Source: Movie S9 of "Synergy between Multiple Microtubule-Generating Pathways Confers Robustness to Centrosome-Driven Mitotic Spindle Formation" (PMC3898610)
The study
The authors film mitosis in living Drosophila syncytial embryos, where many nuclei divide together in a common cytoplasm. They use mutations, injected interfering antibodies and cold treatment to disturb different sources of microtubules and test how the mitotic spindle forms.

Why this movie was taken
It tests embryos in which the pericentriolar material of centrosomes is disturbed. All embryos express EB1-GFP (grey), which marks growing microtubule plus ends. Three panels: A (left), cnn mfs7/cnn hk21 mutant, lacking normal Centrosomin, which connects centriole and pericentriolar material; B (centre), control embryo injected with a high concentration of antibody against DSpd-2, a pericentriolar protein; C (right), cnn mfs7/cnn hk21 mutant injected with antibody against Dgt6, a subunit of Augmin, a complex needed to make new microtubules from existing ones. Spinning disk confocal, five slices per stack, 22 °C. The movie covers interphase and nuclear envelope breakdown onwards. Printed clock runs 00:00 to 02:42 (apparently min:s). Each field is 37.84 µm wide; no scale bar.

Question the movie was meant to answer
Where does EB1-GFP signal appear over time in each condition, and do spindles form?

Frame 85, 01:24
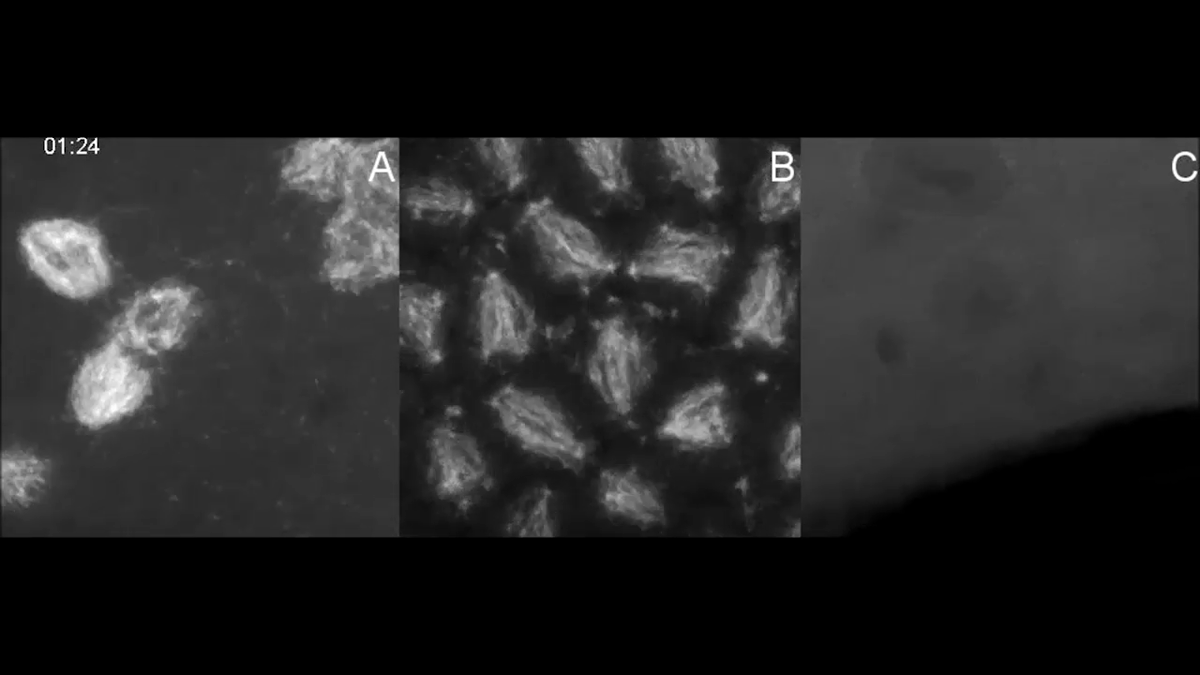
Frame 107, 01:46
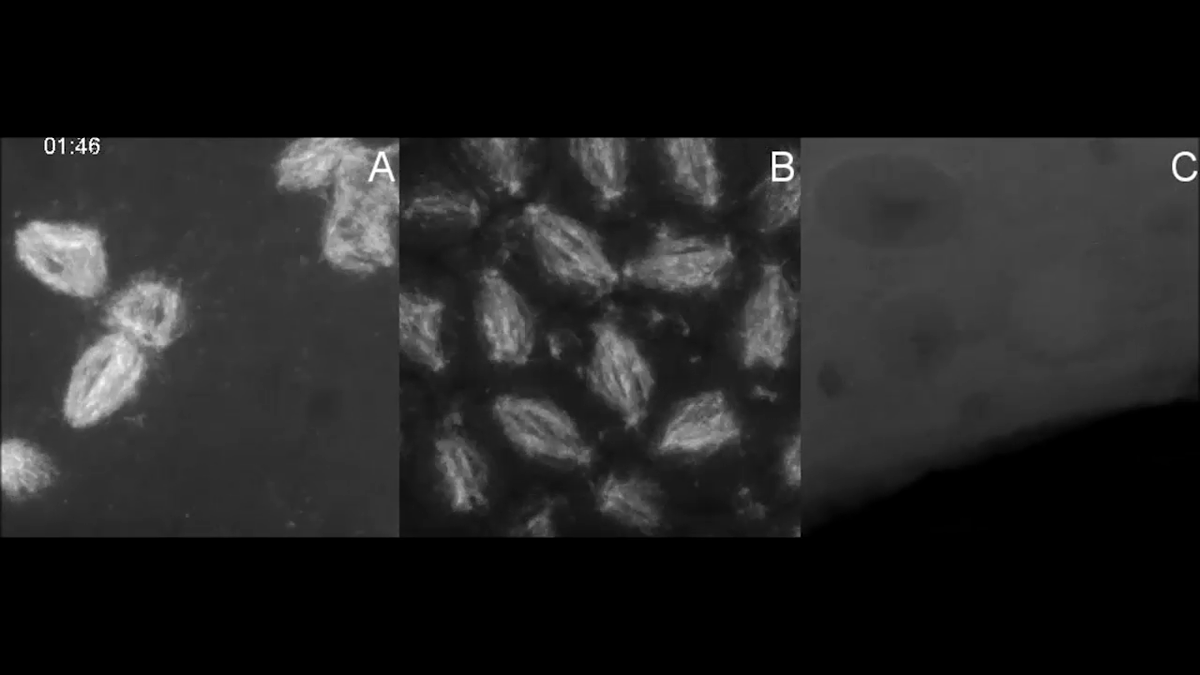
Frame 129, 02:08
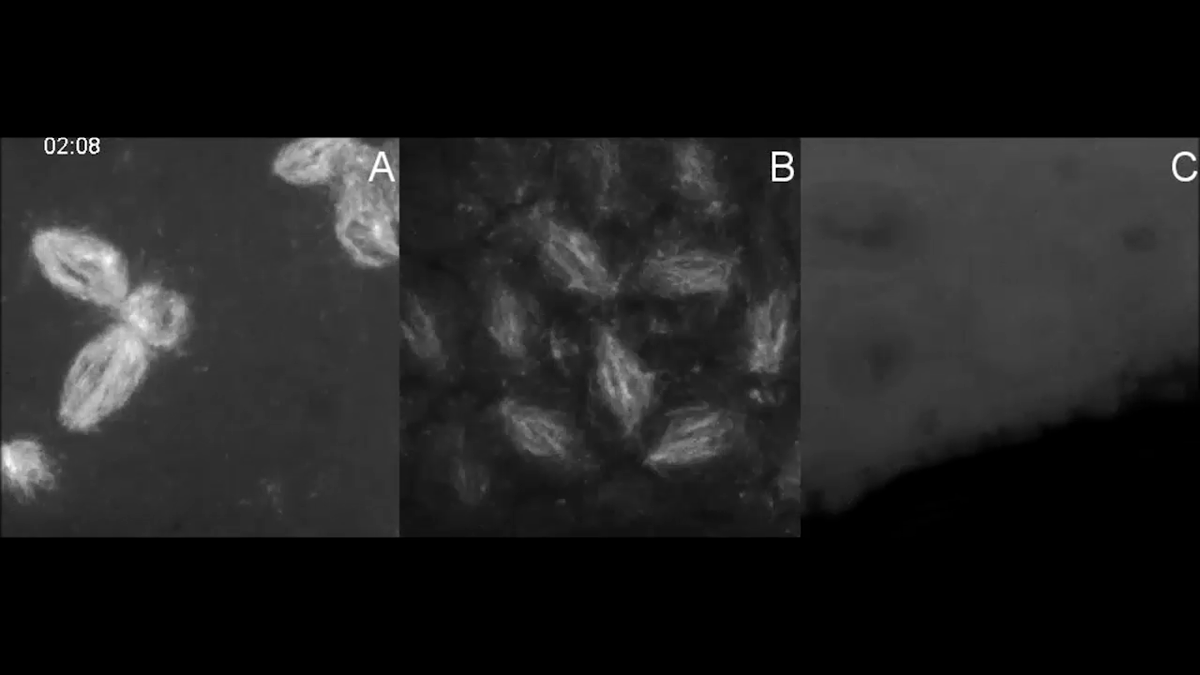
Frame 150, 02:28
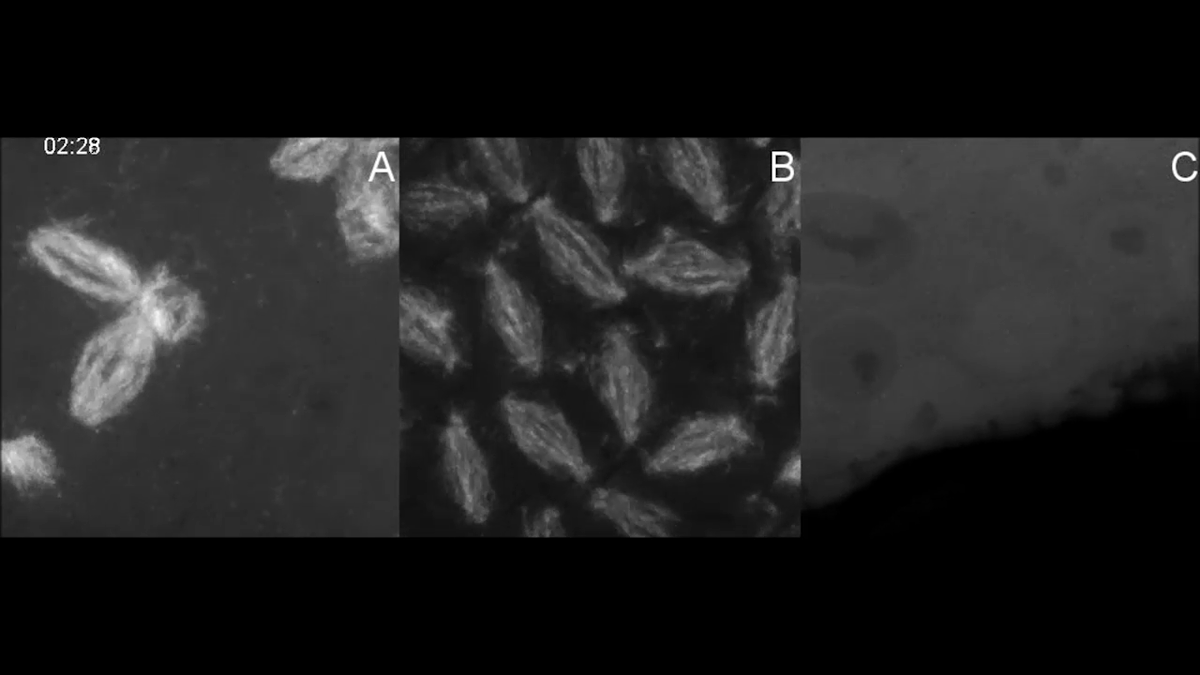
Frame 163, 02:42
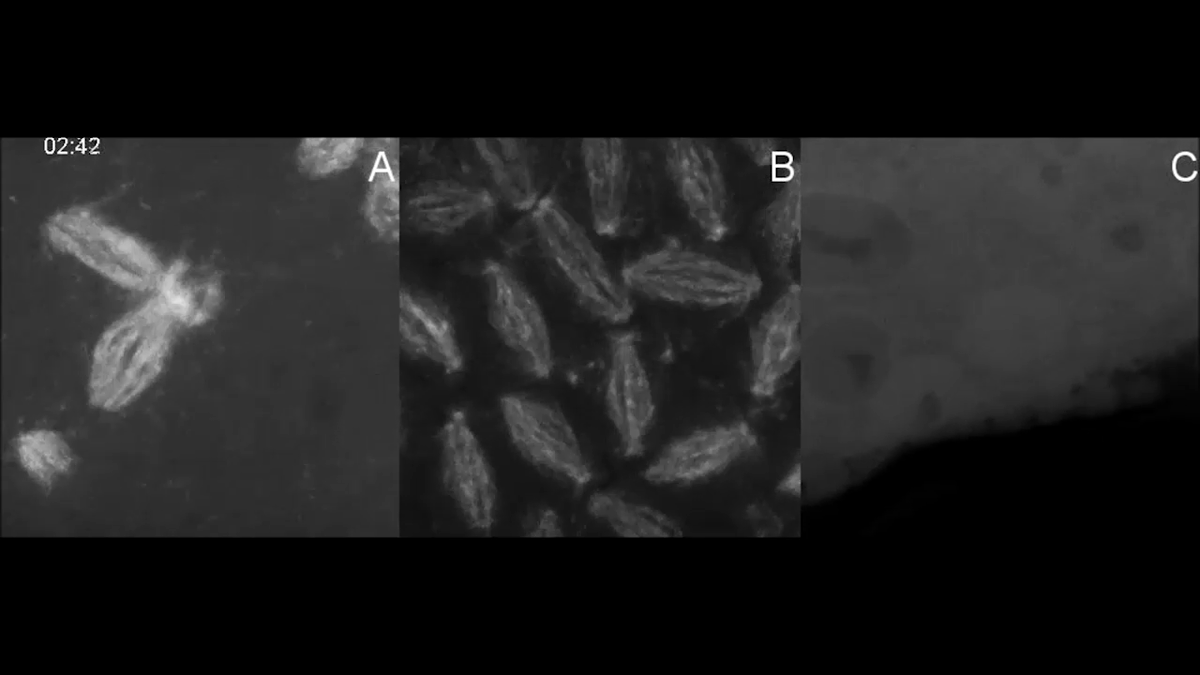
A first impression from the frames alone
The ring array shrinks and fades on its far side while the shared junction brightens. Seen: after the upper lens contacts the ring, the ring's outer side becomes smaller and dimmer while the side facing both lenses becomes the brightest site. Inference: microtubules of the ring may be transported toward the common pole by minus-end-directed motors, so that one array is gradually drawn into its neighbours. This goes beyond stable contact: linked spindles may compete for or share microtubules. An end-on or tilting spindle is the main alternative.

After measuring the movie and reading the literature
Three touching spindles: one ring dims opposite the junction
In one group of three touching spindles, in one fly embryo lacking normal Centrosomin, a ring-shaped microtubule array dims on its outer side while the side facing its neighbours stays bright; a tilted spindle could explain this, and nothing shows that its microtubules are drawn into the neighbours.

This concerns one ring-shaped array in one cnn mutant embryo. No other usable case was found: 0 of 4 other movies contains this condition, and a second group in the same panel is cut by the field edge. Tilt, pole clustering and transport cannot be tested directly, since there are no z-stacks, chromosomes or marked tubulin.

The ring becomes lopsided. Its near-to-far brightness ratio rises from 1.31 to 1.96 between frames 101-113 and 151-163, robust to moving the hand-placed landmarks. The far side falls by 28%; the near side rises by only 7%. Both nearby lenses also fade, by 25-27% over frames 105-161, against 38% for the far peak, so much of the dimming is shared. Background and fine contrast are steady.

The order does not fit the first reader's account. Most of the shrinkage, 76 to 54 px, precedes frame 113, while the upper lens joins only at frames 107-115. The lower lens was adjacent earlier, so its influence is not excluded.

Neither of the two lenses gains signal, and ring plus patch loses about 6%, although the border between arrays is uncertain. This gives no support to one array feeding its neighbours. EB1-GFP marks growing ends and cannot show movement of microtubules.

A tilted spindle imaged in a thin slab can produce the late appearance: 32 of 240 simulated settings do, with a maximum ratio of 2.27. The model has assumed shape and depth, and the other 208 settings do not fit. It also fails to give the large early ring: simulated end-on spindles are 48-60 px, the ring was 76 px. Late assembly could account for that: the ring brightens while the lenses are steady, and one isolated array compacted by 20% earlier. After frame 121 EB1-GFP texture shifts weakly outward from the patch, without sideways bias; before that it does not measurably.

I favour a late-assembling spindle that compacts and tilts beside its neighbours' poles (about 55%). Transport to the shared pole is possible (about 15%).

Figure 6, the Movie S9 legend and the text read do not describe the trio; Figures 7, S1 and S2 concern other conditions. The nearest opened paper shows paired spindles sharing a pole in parthenogenetic Drosophila embryos. What is left as new is a single live example with three arrays.

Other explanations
Ring microtubules transported to the shared pole or into neighbours (~15%). For: the near side holds while the far side falls beyond the lenses' decline; clustering of minus ends by dynein/NuMA is shown in mammalian cells (PMC5706958). Against: 0 of 2 lenses gain signal (-15%, -25%), ring plus patch loses little (-6%, uncertain split), and changes begin before the upper contact. EB1-GFP cannot test lattice transport; outward plus-end growth does not exclude it.
Local loss of microtubules or sinking of the outer half out of the slab, without tilt or link (~17%). For: far dimming exceeds the lenses'; thin stack. Against: the near side does not fall with it.
Overlap of three arrays in projection (~8%). For: three arrays meet there. Against: the patch is in the ring wall at 135-146 before the upper lens joins.
Bleaching, focus or display only (~5%). For: panel A total and panel B mean decline. Against: near side does not decline; background and fine contrast steady.

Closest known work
Nearest, opened: PMC9910410. D. ananassae parthenogenetic embryos form two spindles in tandem sharing an MTOC at joined poles; anastral poles are proposed to attract asters; astral microtubules are said to prevent spindle fusion. Same: spindles in common cytoplasm joined at a pole. Differs: fixed, two spindles, astral shared pole, other species. Left as new: only a live view of one three-array contact in a cnn embryo, with redistribution inside one array.
Opened: PMC10153138, spindles fused between neighbouring nuclei after Btsz depletion; centrosomes present, furrow defect.
Opened: PMC5706958, minus-end transport to poles within mammalian spindles.
Opened: PMC5004617, tripolar spindles after Bsg25D loss; no shared pole between nuclei in the passages returned.
Search result only: PMC8563290, dual spindles in bovine zygotes. Older cnn papers reporting fused spindles are recalled from memory, not found or read.

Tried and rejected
(1) First simulation: one size only, maximum ratio 2.0; replaced by a 240-setting scan, which showed tilt does not explain the early large ring. (2) Outer-box total 268k to 107k: not used as loss, because the box follows hand-placed landmarks and falls with the outline. (3) Watershed totals: kept with caution, fail at 160. (4) First flow test replaced by local registration with sideways control. (5) Lower-left array as an unattached control: cut by the field edge in most frames. (6) Upper-right group as a repeat: cut by the edge. (7) First script failed on import.

